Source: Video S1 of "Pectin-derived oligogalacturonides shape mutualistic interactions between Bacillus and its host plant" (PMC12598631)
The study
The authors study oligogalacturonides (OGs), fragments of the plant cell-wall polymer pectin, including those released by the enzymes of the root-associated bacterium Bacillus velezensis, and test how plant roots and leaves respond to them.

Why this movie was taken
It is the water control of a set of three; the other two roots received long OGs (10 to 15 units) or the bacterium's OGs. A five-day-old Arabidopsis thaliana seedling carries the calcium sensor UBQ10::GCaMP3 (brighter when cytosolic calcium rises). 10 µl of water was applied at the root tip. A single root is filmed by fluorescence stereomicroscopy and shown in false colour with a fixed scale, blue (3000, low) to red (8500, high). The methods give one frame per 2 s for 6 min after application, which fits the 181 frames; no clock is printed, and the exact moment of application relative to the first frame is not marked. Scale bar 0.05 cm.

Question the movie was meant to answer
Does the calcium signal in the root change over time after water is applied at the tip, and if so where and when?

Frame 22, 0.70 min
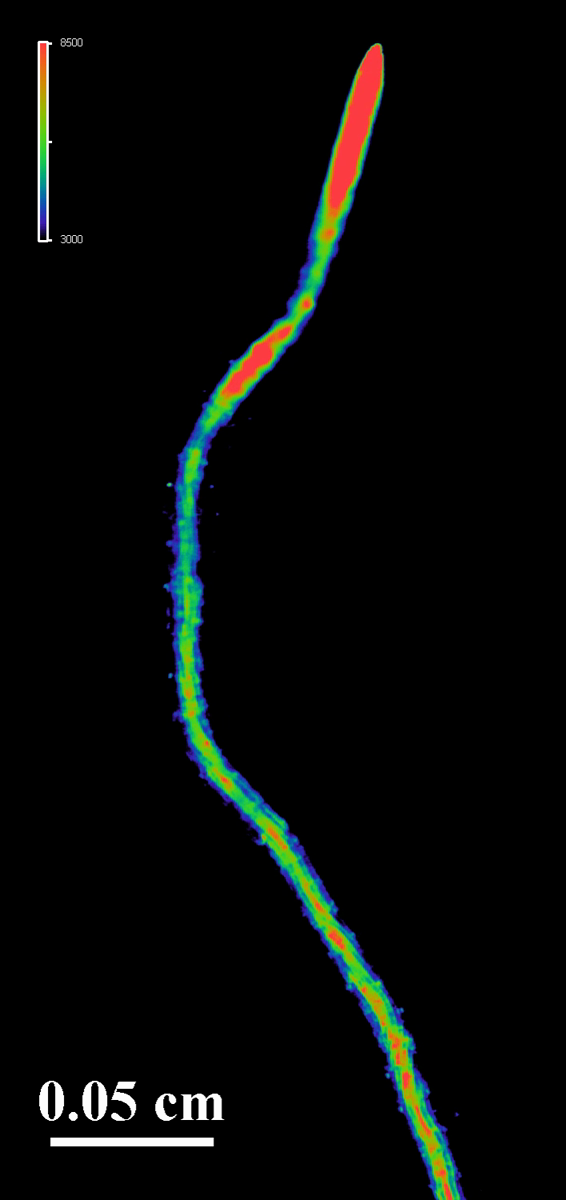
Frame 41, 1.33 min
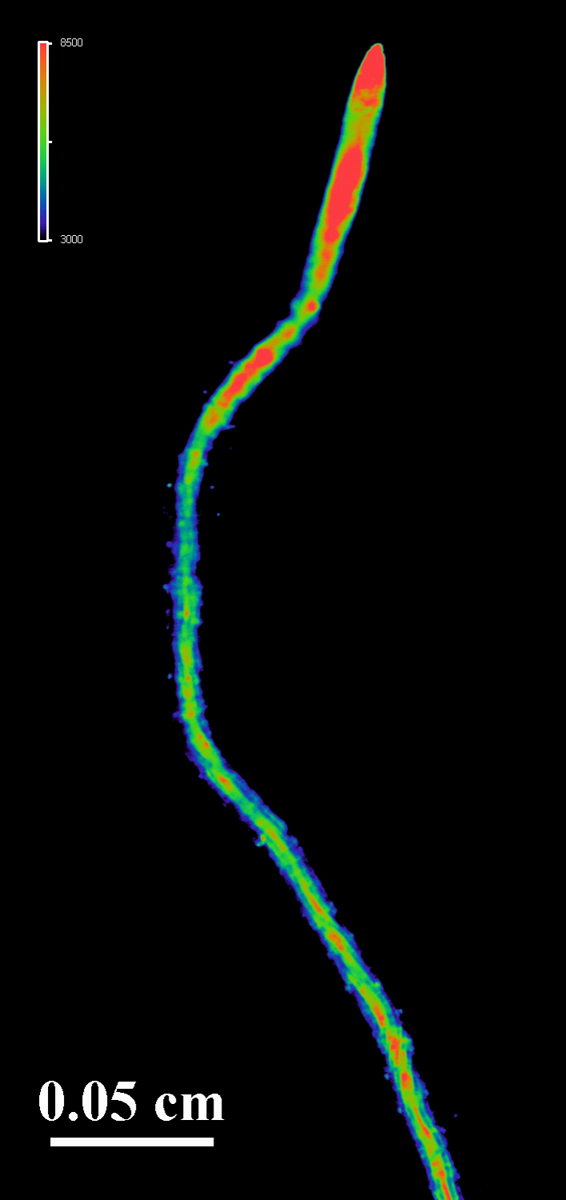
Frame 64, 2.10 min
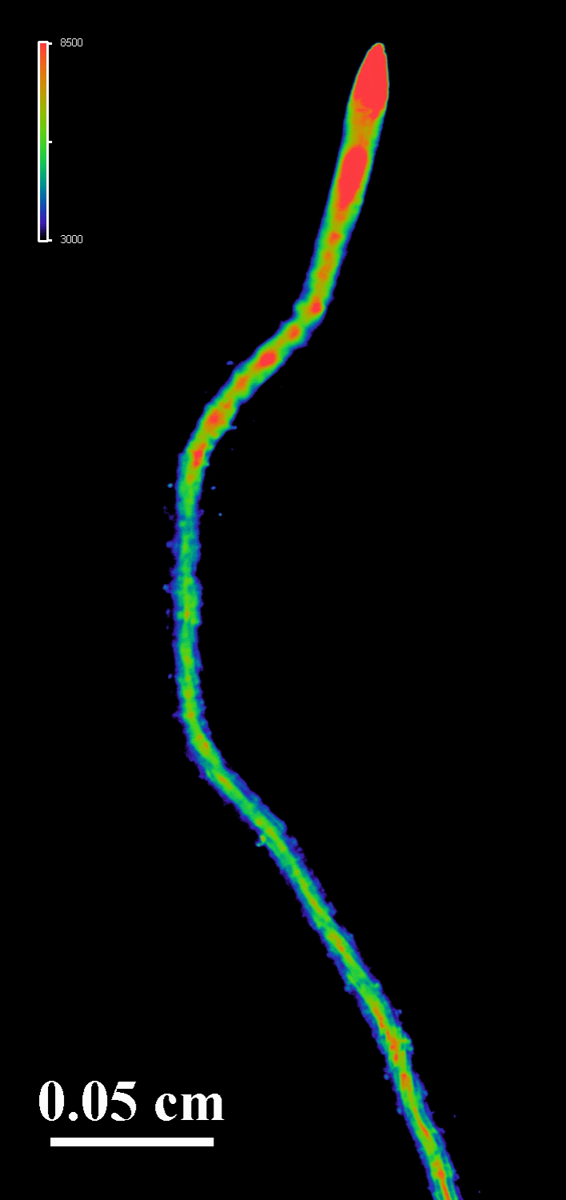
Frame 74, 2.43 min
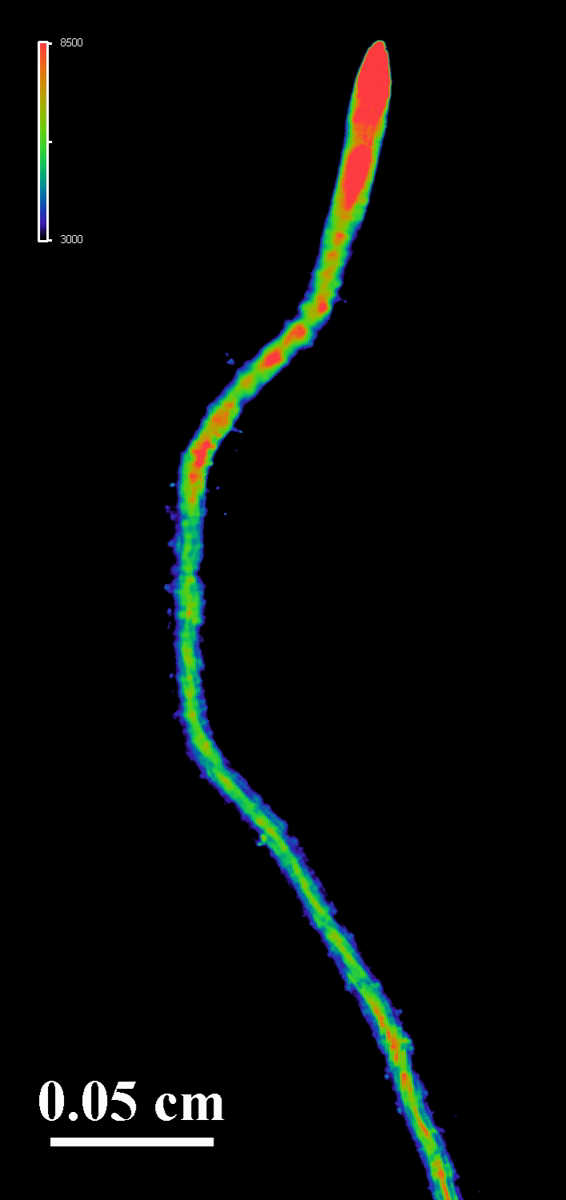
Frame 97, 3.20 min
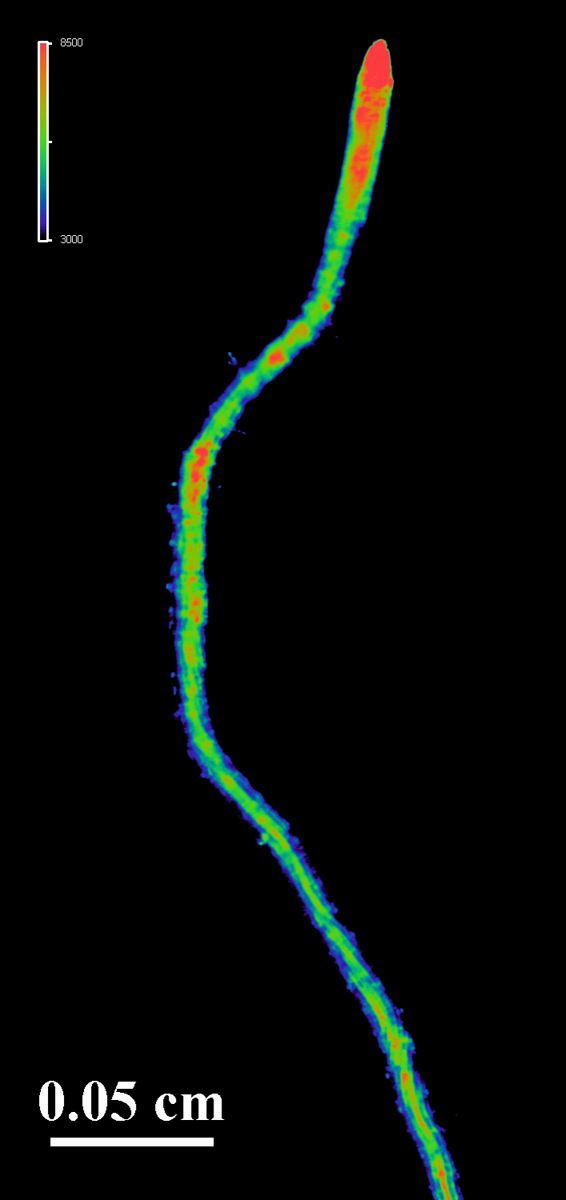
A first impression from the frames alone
Meristem and elongation zone rise a second time out of phase. Seen: while meristem GCaMP3 falls below the cap from about 0.9 min, cells at 0.5-0.75 mm climb again. Later the meristem refills while the elongation zone holds or shrinks, and both then fall. One pulse of stimulus followed by passive recovery does not predict this alternation. Inference: coupled regions with refractory periods, an apoplastic or electrical relay, or a second mechanical input from root movement. A single alternation cannot establish an oscillator.

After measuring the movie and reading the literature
Two root zones take turns calcium-signalling after water
After a drop of water on the tip of one Arabidopsis root, the calcium-sensor signal fell and rose again in the dividing zone and in the nearby elongating zone at different times, so that one was high while the other was low; this alternation was seen in 2 of 3 roots filmed, each given a different liquid, and in the third the two zones rose and fell together.

Four tests the mechanism needs cannot be run here: uncapped data, more water roots, a drop-free control, and touch- or osmotic-specific treatments. What follows is therefore a checked pattern with an inferred cause.

A drop of water on an Arabidopsis root tip is meant to be the quiet control. Near the tip it is not quiet. I converted the false colour back to intensity and followed it along the midline. The first millimetre or so brightens within about 20 s. The near elongation zone (0.5-0.75 mm) then falls to a trough at 0.57 min and peaks again at 1.33 min. The meristem (0.15-0.32 mm) stays capped longer, reaches its trough at 1.40 min as the elongation zone peaks, and refills by 2.63 min while the elongation zone falls. The zones correlate at -0.95 over frames 20-80, with or without detrending; later both decline together. Cap-colour pixel counts, which need no decoding, agree.

The pattern is bounded. It keeps its sign for all 12 zone choices within 0.5-0.85 mm, though strength varies from -0.35 to -0.95; at 0.85-1.0 mm in this root the signal follows the meristem instead. So it is not the whole elongation zone.

It is unlikely to be a simple artefact: troughs lie below the cap, no frames repeat, the tip moves 15 µm, and dimming of the mature root has the wrong sign. Local focus, swelling and pH effects on this single-wavelength sensor remain possible; the meristem does look wider later.

The other two roots received OGs. S3 shows nearly the same clock (elongation-zone trough 0.63 and peak 1.40 min; meristem 1.37 and 2.67 min; r -0.97), although its tip moved 85 µm. S2 does not alternate: r +0.96 and no frame of 62 with opposite slopes. The elongation-zone rebound is 3 of 3 roots, the alternation 2 of 3.

The most economical reading is a two-phase response to the drop whose second phase is delayed differently by position. Coupling, refractoriness or relay is untested, second-rise times give no common direction of spread, and one cycle is no oscillator.

The paper quantifies calcium only 0.26 cm from the tip, where its mean control trace is nearly flat; Fig. 3, text and supplement do not describe or plot the tip event. Drop-induced control responses in GCaMP3 roots are already reported (PMC7503278), and two-phase, zone-specific responses to ATP too. What is left as new is the opposed timing within the first 0.85 mm: a new case of a known kind.

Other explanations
1. Secondary spread from the capped 0.34-0.5 mm band, or coupled zones (about 18%). For: S1 EZ half-rise moves shootward from 0.77 min at 0.56 mm to 1.47 min at 0.80 mm, and the 0.85-1.0 mm peaks are later still. Against: in S3 the EZ rebound is nearly synchronous over 0.52-0.96 mm. In S1 the meristem refill includes a cap-colour front moving from the tip (0.15 to 0.26 mm, 1.33-2.37 min), in S3 a separate island at about 0.23-0.30 mm. No single direction.
2. Second mechanical or bending input (about 8%). For: the S3 tip moved 85 µm and the S2 tip 49 µm between frames 28 and 97. Against: the S1 tip moved only 15 µm, with the timing of S3.
3. Local optics: focus, drop lensing, drying, swelling (about 10%). For: S1 meristem lit width grows 33.7 to 39.7 px between frames 28 and 75; the edge-sharpness proxy changed over the same period and was not decisive. Against: sign opposition and recurrence in S3.
4. pH effect on GCaMP3 (few %): not testable.
5. Cap artefact: rejected, troughs are below the cap.
6. Self-sustained oscillator: unsupported, one cycle then decline.

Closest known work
Nearest: PMC7503278 (opened, passages by search word). Same: UBQ10 and cell-type GCaMP3 roots, a control drop of half MS raises calcium (ascribed to touch or hypo-osmotic shock); biphasic, triphasic and oscillatory signatures after aluminium; zone ROIs for ATP. Differs: no opposed timing of meristem and EZ after the control in the passages read; its figures were not viewed, so this is not excluded.
PMC10286661 (opened): ATP gives a first rise in the apical millimetre and a second at 2.5 mm. Control drop: monophasic by aequorin, little change by GCaMP3, which differs from this movie.
PMC6943698 (opened): ATP wave, apical then sub-apical; reviews zone-specific responses.
PMC7570281 (opened): monophasic touch response to liquid in whole 1 cm tips, which would average zones.
PMC9871814 (opened): salt/PEG shootward waves, 5.9 and 10.5 µm/s; no return phase in passages read.
PMC8998941 (opened): no match.
From memory, not opened: Monshausen 2009, Shih 2014 (touch or bending), Rincón-Zachary 2010 (zone signatures).
Left as new: only the opposed timing of the second rise in two zones within the first 0.85 mm, in 2 of 3 roots, including one water control.

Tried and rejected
Cap artefact (troughs below cap; cap-colour counts agree). Repeated frames (none). Bleaching in S1 (wrong sign for the rebounds). Tip movement in S1 (15 µm); not excluded for S3 (85 µm). Trend as source of the correlation: detrending leaves r -0.95 in S1 and -0.97 in S3. One zone choice only: sign holds in 12 of 12 choices inside 0.5-0.85 mm, strength varies (-0.35 to -0.95), sign reverses at 0.85-1.0 mm in S1. One travelling second wave: no common direction. Edge sharpness as focus test: inconclusive. Obligatory alternation: rejected by S2. Caveat: the S3 tip leaves the frame late, slightly shifting distances.

